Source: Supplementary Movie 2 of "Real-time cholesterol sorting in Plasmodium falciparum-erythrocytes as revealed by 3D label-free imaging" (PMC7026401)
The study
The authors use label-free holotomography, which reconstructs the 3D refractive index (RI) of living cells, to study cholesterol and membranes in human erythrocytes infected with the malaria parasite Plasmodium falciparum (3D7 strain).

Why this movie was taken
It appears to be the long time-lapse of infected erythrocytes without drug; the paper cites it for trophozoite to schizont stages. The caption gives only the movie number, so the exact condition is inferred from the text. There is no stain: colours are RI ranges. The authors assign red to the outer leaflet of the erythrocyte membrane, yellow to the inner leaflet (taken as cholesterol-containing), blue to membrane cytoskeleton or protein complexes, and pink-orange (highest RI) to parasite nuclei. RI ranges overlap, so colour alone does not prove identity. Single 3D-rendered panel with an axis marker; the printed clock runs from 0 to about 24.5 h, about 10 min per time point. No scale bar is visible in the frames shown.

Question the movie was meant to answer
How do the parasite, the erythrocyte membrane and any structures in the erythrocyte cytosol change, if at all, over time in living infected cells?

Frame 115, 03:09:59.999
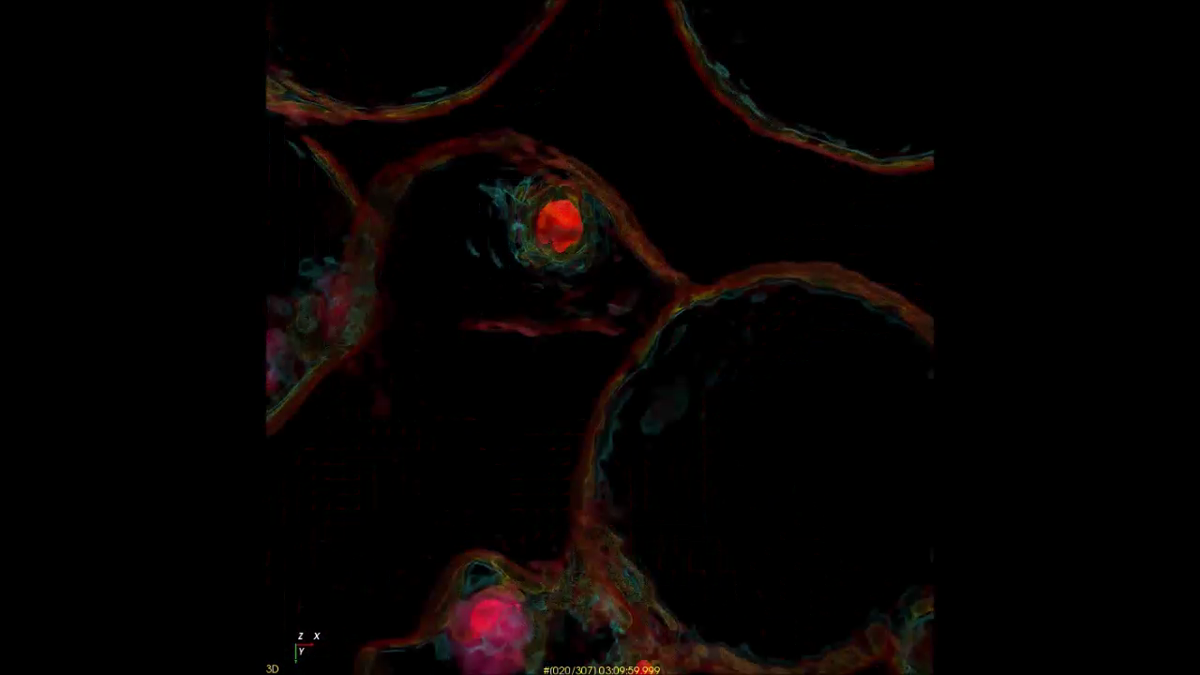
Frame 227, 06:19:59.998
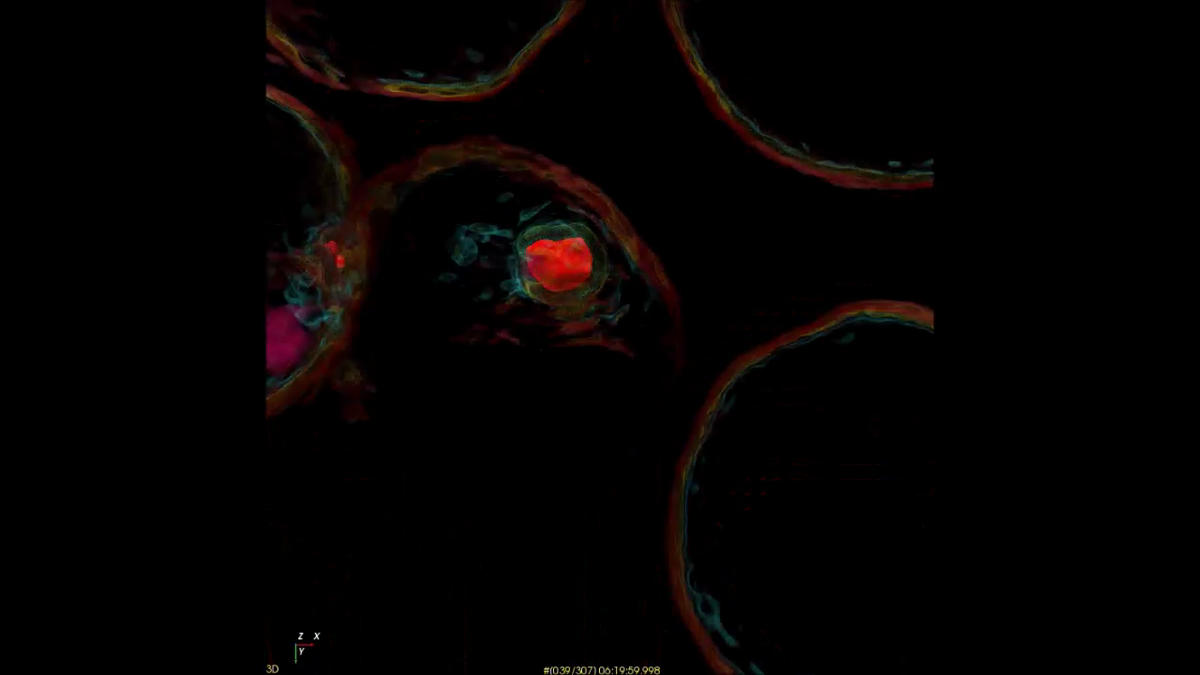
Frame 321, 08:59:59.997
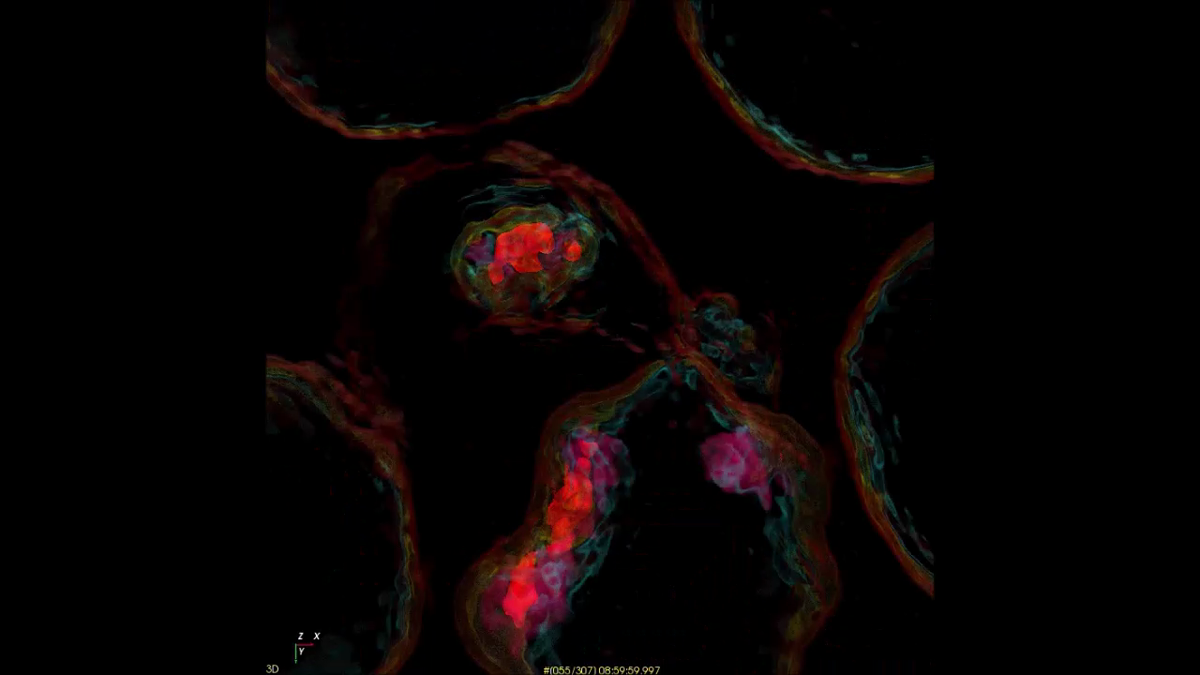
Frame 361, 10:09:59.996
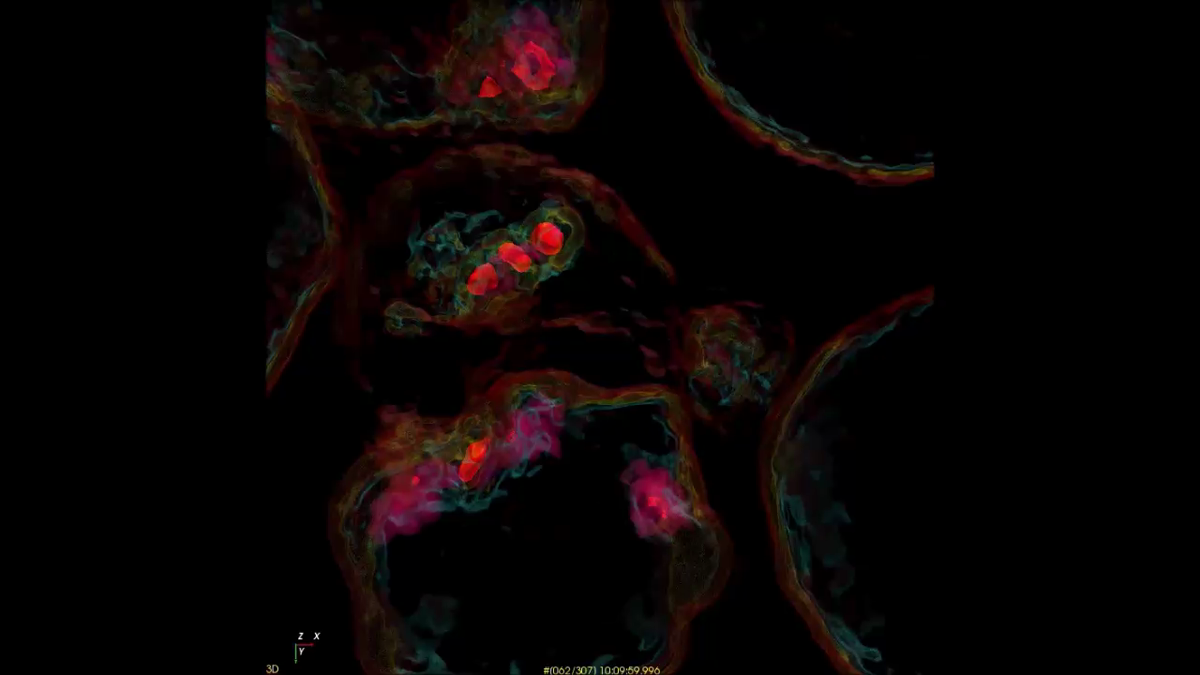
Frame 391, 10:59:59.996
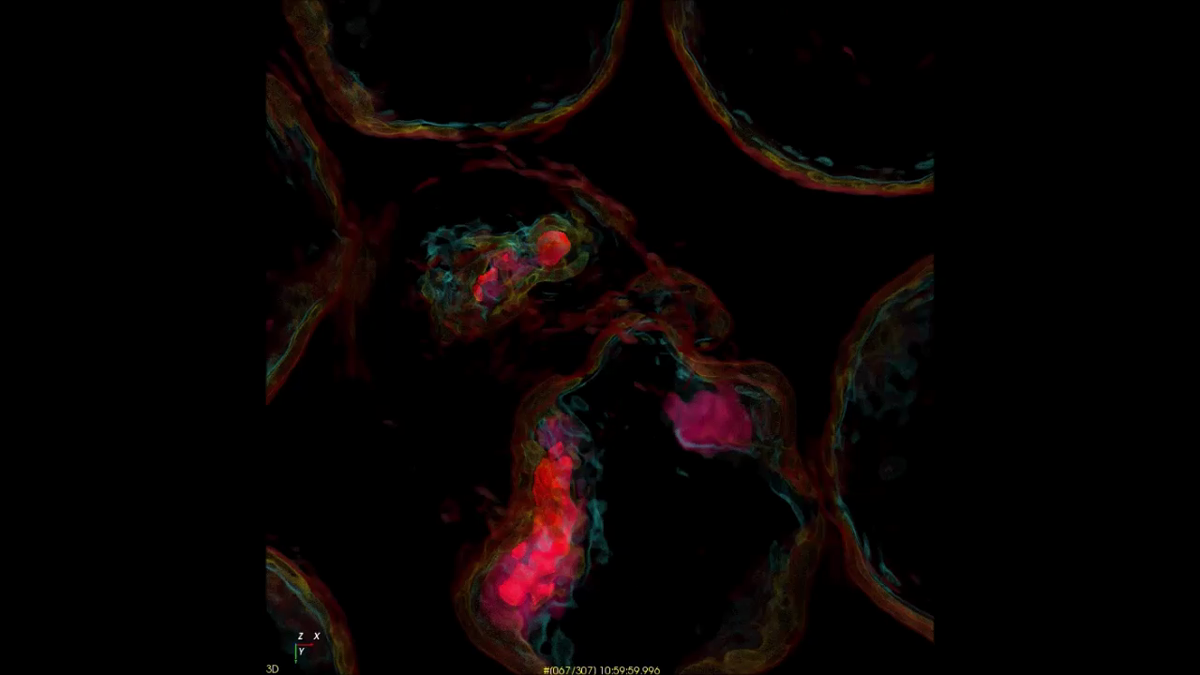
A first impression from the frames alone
Other objects come to occupy the half of the host that faded, so that half may really have gone. Frames: until about 2:10 the host outline is nearly a full circle, and the streak crosses its interior. Later only the dome on the parasite's side remains, and other objects appear in the vacated footprint. A small membrane-bounded body lies there at 8:20, the buckled infected neighbour fills much of it from 9:00 to about 14:00, and a small faint infected cell drifts through at 16:40. The dome barely moves before this, so drift of the host does not explain it. Inference: falling haemoglobin contrast alone would leave a body that still excludes neighbours. The host therefore probably retracted, collapsed, tilted upright or lost that half, unless the cells overlap in height. The earlier notes treat haemoglobin loss as a leading explanation and do not use this occupancy argument.

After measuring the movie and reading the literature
Overlap does not prove half the host vanished
Neighbouring cells do appear inside the faded half of one malaria-infected red cell, but they already did so briefly before it faded, and the movie leaves weak parts of the cell undrawn, so their presence does not show that this half has gone.

The test that would decide this, side slices showing the height of host and neighbours, cannot be run: the movie is one rendered view of one host cell. What follows judges the argument, not the final fate of the cell.

The host carries a trophozoite and lies still while neighbours drift past. The side away from the parasite fades, and other cells appear there. The first reader argued that a body still present would have kept them out.

The late overlap is real. More than 5% of the lower footprint is filled in 3 of 11 time points up to frame 61, 4 of 9 to frame 115, 12 of 34 to frame 320 and 14 of 14 from frame 321 to 503. The lower-left rim also fades, from 39% of its band drawn to about zero.

Three things break the step from occupied to gone. First, neighbours overlap this host before the fade. In one of the three early cases the host's rim is drawn inside the neighbour, and it stands free at the next time point; in the other two the flank is drawn again afterwards. Uninfected cells also overlap in Movie 3, one pair in 16 of 16 frames viewed. Second, the bottom arc was scarcely drawn even at the start, yet Fig. 2G, which looks like the same cell at time 0, shows a ring of cytosol there around a dark hole. Third, such holes are how this rendering draws the dimple of a whole uninfected cell (Fig. 1H), and the display window depends on refractive index and its gradient (Fig. 1F), so weak edges can go missing.

The likeliest reading, inferred, is a lopsided cell whose thin, dimpled side is overlapped by neighbours while its weak rim drops below the display limits. Published holotomography reports falling refractive index and cytosol volume in P. falciparum-infected cells with surface area unchanged (PMC8889714).

Several results point the other way. Intrusion deeper than radius 0.55 occurs in 13 of 14 late time points but none of the first 11. No host rim was seen inside the neighbour in the four late frames inspected closely, whose top edge runs along the streak in two of them. Rim signal persists on the old lower-left outline in only 9 of 20 neighbour-free time points after the fade, and some of that is the end of the surviving flank. I have therefore raised real retraction to about one in five. It is not excluded, only unsupported by the occupancy argument.

The paper does not discuss any of this. The finding scores low.

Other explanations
1. The thin half really retracted or collapsed (about 20%). For: rim-band fill 39% to about 0; deep intrusion in 13 of 14 late time points; by 18:40-24:30 mainly a compact parasite with faint rings is drawn. Against: 3 of 11 early intrusions with the rim present; bottom arc undrawn when Fig. 2G shows cytosol there; fragments near the old outline in some later time points. No z test.
2. The cell tilted upright (about 8%). For: flat-bottomed dome. Against: streak present from frame 1, no turning seen. Not testable without z.
3. Lysis or haemoglobin leak leaving a ghost (about 5% for this window). Against: dome rim falls only about 13% (70 to 61).
4. Drift or codec carry-over alone (<2%): the dome is still while neighbours move; the inner rim at frames 15-19 is steady and displaced 4 px from frame 11.

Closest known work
Nearest: PMC7026401 (source, opened); Fig. 2G shows the supposedly missing half. What it lacks is any account of that half over time.
PMC8889714 (passages opened): for P. falciparum, mean RI 1.373, 1.371, 1.367 and cytosol volume 81, 75, 67 fl from ring to schizont, surface area reported unchanged. Same: falling host contrast. Differs: fixed-stage populations, no single-cell follow-up, no overlap.
PMC11937545 (passages opened): continuous 3D imaging with membrane dye, suited to the missing test; loss of half a host is not in the passages read.
PMC4650620: listing only.
Left as new: only the occupancy time course of one cell, which does not establish a biological event.

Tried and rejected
A free ellipse optimisation collapsed onto the upper rim; replaced by a RANSAC fit checked by eye. Rim averages mislead when neighbours cross, so a neighbour-free subset with inner and outer control bands was used; on the lower right only 1 of 20 time points in frames 201-320 was clean, so that side is untestable late. The footprint's bottom is extrapolated from a partial rim, so fill percentages are approximate. The mask is cut just below the ellipse centre, so nearness to the streak was judged by eye. Fig. 2G was matched to frame 1 by eye, not registered. Movie 1 uses another rendering. Searches 23, 22 and 28 gave little.

